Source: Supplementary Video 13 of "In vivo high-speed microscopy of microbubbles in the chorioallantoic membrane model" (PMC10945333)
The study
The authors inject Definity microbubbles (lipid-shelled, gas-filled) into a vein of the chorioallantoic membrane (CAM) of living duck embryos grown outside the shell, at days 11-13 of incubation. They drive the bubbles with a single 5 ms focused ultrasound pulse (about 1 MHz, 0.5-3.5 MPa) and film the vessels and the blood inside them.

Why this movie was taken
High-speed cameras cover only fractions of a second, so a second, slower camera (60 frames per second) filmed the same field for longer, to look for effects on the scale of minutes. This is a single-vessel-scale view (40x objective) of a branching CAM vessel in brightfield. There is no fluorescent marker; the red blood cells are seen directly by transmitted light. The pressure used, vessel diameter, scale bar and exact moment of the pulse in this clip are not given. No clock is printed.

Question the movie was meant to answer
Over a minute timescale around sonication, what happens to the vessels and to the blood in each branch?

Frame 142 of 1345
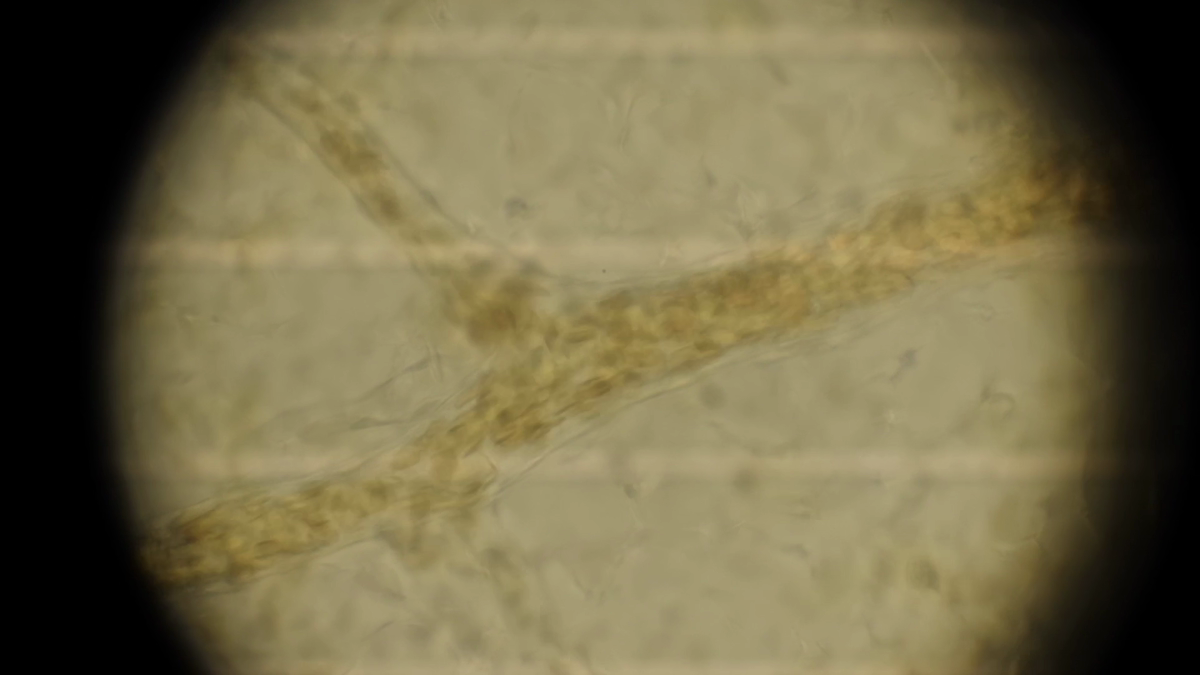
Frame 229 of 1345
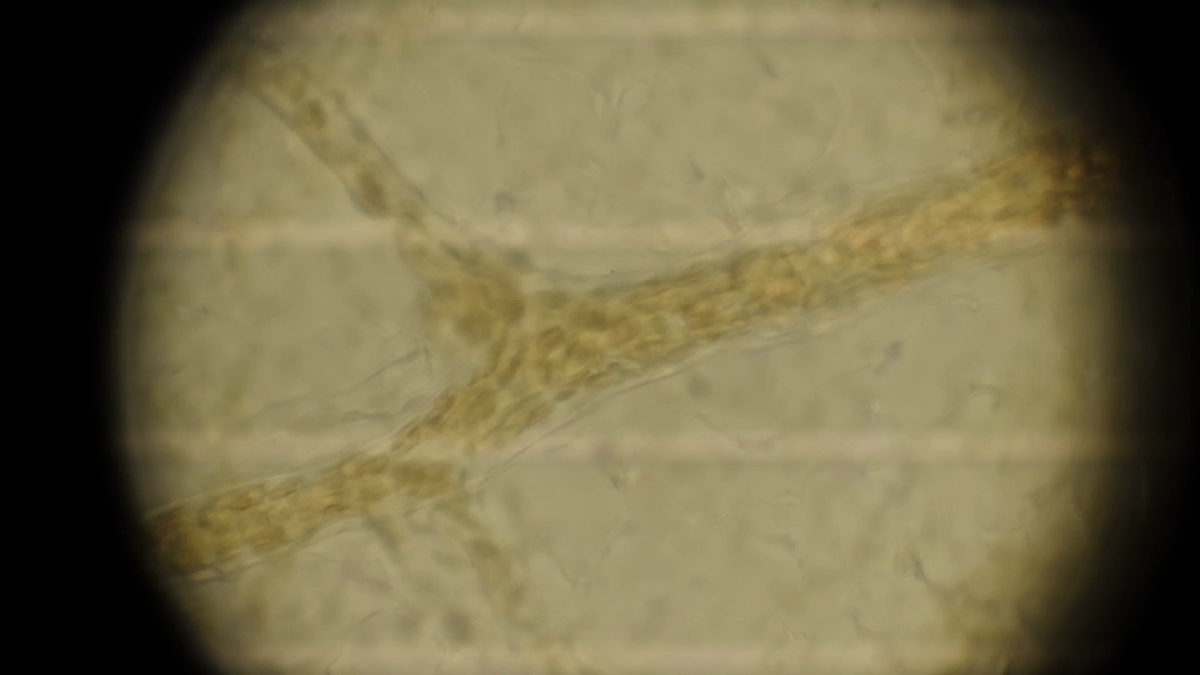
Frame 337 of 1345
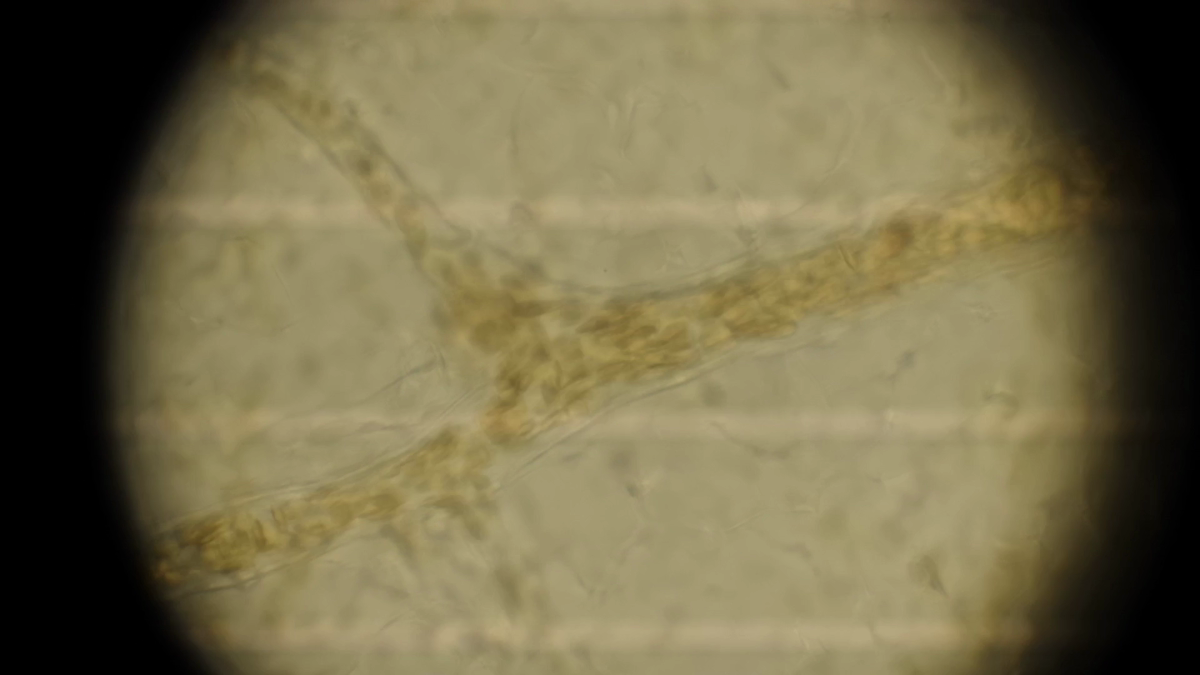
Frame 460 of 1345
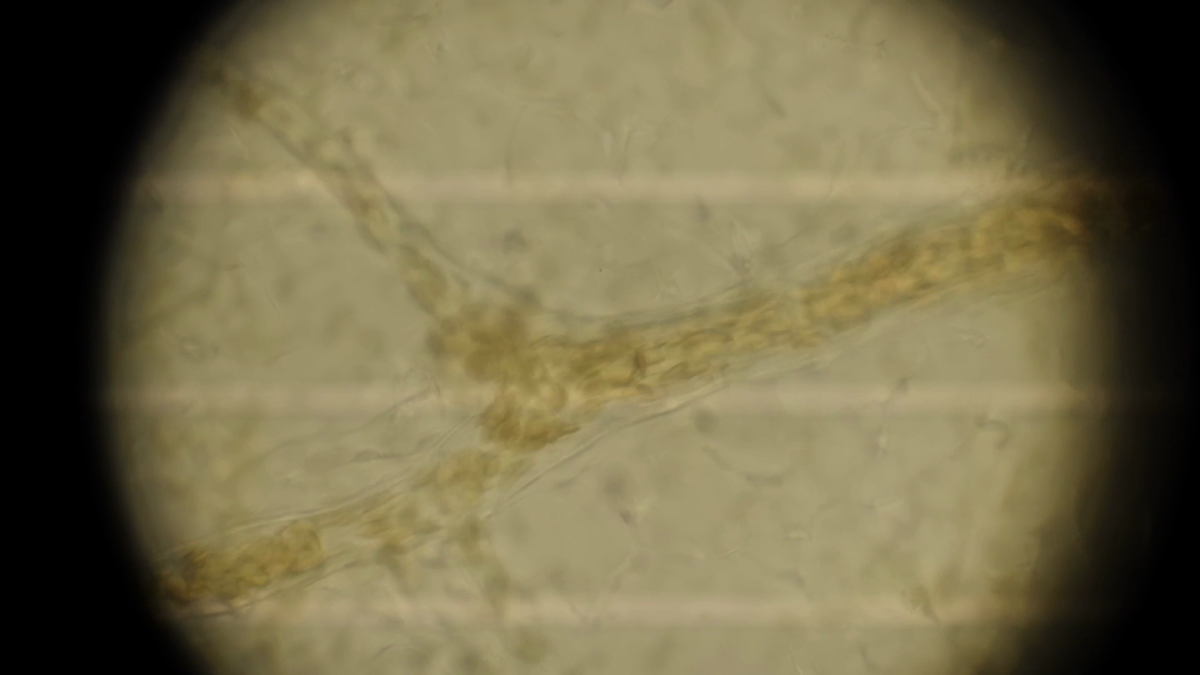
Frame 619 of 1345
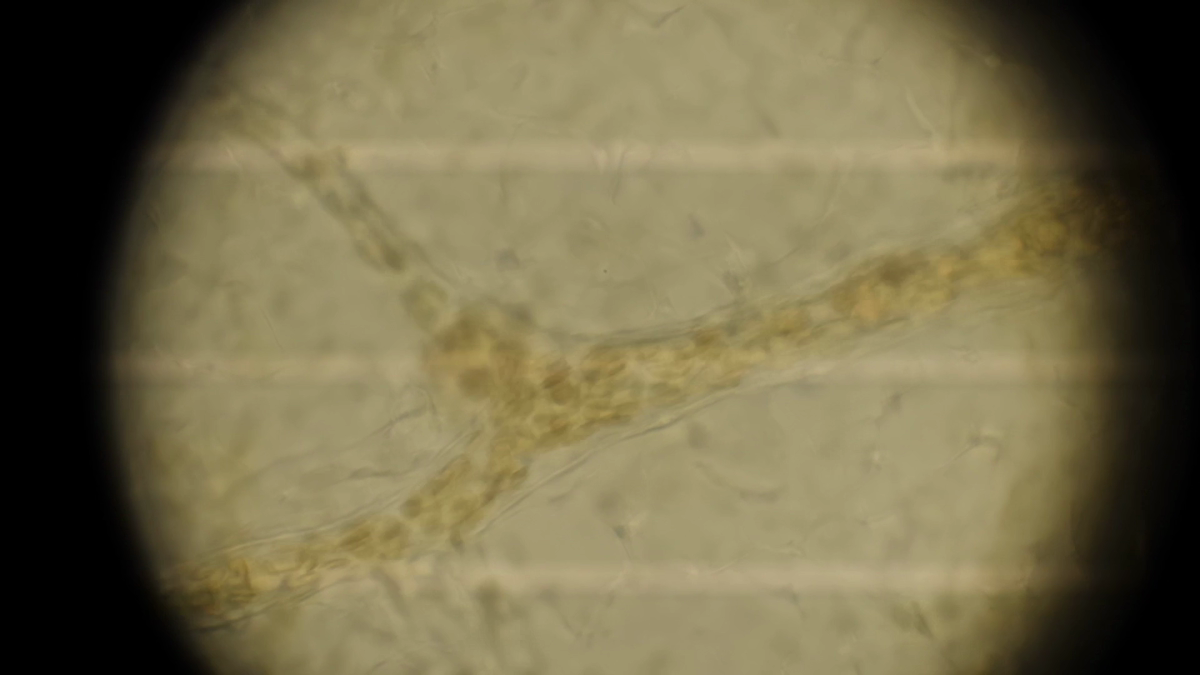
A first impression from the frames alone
The stationary red-cell mass bulges past the projected wall line, so it may lie in or outside the wall instead of plugging the lumen. Seen: a small dense spot inside the branch funnel becomes, by about frames 538-615, a mass on the stromal side of the junction. It extends past the line joining the outer wall of the upper branch to the wall of the lower-branch limb. Moving cells stay on the side facing the main vessel, and the mass is blurred while cells beside it are sharp. Inference: red cells collecting within the wall or in a perivascular pocket, such as a contained leak at a bubble-damaged bifurcation, fit this better than a simple plug. Such a pocket could press on the inlet from outside. An out-of-plane branch stump or an eccentric thrombus would also fit. Depth is unknown.

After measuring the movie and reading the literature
Static blood mass bulges beside a vessel fork
In one movie of a duck-embryo vessel treated with microbubbles and ultrasound, a still lump of red blood cells at a fork spreads by roughly one cell length beyond the side branch's early edge, and the authors' own supplementary figure already marks that spot as a clot with blood leakage.

Whether this red-cell mass lies inside or outside the vessel wall cannot be decided from the film. No focus stack or wall label exists, and the test of cause (local pressure against general constriction) cannot be run. Everything below concerns one fork in one movie.

When a bubble damages a fork, blood may clot in the lumen, leak, or do both. The first reader saw a still mass at the side branch's inlet bulge past the wall line and suggested a pocket in or outside the wall.

The still mass is real. Stabilised motion maps show a poorly moving island in the stromal half of the branch funnel from the start, while blood moves in the main vessel and along the funnel's upper wall. Its texture persists far longer than that of the main vessel. It is present, and blurred, in frame 1.

The bulge is modest. At the mass's upstream shoulder the stromal edge moves outward in 3 of 3 stabilisations, by 9 to 26 px with a fixed threshold and 10 to 25 px at half-maximum, roughly half to one red-cell length. Against it, the edge across the mass centre moves +9, +9 or -5 px depending on the reference, and total blob area does not grow, though its persistently red part does. A larger widening further up the branch failed the fixed-threshold check and is withdrawn. Part of the impression comes from the branch beside the mass narrowing and emptying.

A mural clot with limited leakage fits best, at about even odds; a clot wholly within the lumen is the main rival. Compression of the inlet is not supported: the parent vessel is marked as constricted too, and contained bleeds in mouse cortex slow nearby capillaries without crushing them.

The source paper already marks the event. Supplementary Figure S8C places a clot star and a stromaward leakage arrow on this mass, while the legend speaks only of 'downstream events'. Earlier mouse work also found clots close to leaks. It did not repeat in the two other longer movies opened: the swelling in Video S7 is slowed but not static, and S8 has no mass.

One side point: cells still move in the upper branch late in this clip (frame-to-frame change 9.05 falling to 4.41), so complete cessation is not reached within it.

The first reader described the static mass correctly and the bulge partly. What goes beyond the authors' annotation, pressure on the inlet, remains untested.

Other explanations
(1) Eccentric clot wholly in the lumen of the original funnel, seen to stick out because the branch beside it narrows and empties (about 32%). For: the mass starts inside the funnel, total blob area is flat, Fig S7A shows clots in swollen segments. Against: outward shift at the shoulder in 3 of 3 references; the authors' leakage arrow. (2) Out-of-plane branch stump or steeply diving branch origin packed with stalled cells (about 12%). For: blurred beside sharp cells from frame 1. Against: its outline changes. (3) Bulge from drift, tissue deformation or focus (about 6%). For: reference-dependent centre edge and, in two references, rising blur. Against: same-sign shoulder shift in all references and both criteria.

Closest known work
Nearest: PMC10945333 (source; opened, checks, and Fig S8C). Same event, already annotated clot plus leakage. What is left as new is only the untested proposal of a contained pocket pressing on the inlet. 
PMC9800738 (opened): mouse tumour vessels; focal leaks near bifurcations, with clots close to points of disruption. Differs: fluorescent dextran, other tissue. 
PMC3197572 (opened): laser-ruptured cortical arterioles; a compact red-cell core limited by clotting, nearby capillaries not crushed, flow slowed about 20%. Same kind of contained bleed; differs in tissue and injury. 
PMC8445961 (opened): puncture thrombi capped on the extravascular side with trapped red cells. Differs: electron microscopy, large hole. 
PMC9232457 (abstract only): ultrasound vasospasm in chick CAM.

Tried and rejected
Half-maximum width at t=205 (55 to 81 px): withdrawn, since a fixed threshold does not support it. Video S7 as a repeat: rejected, its swelling is not static. Overlay of the first outline alone: rejected, reference-dependent. Fixed 0.15 branch-edge threshold: fails once the branch empties. First patch registration gave false matches; a full-array computation ran out of memory. Micron conversion not trusted. The pulse frame was not located, so frame 1 may follow sonication.

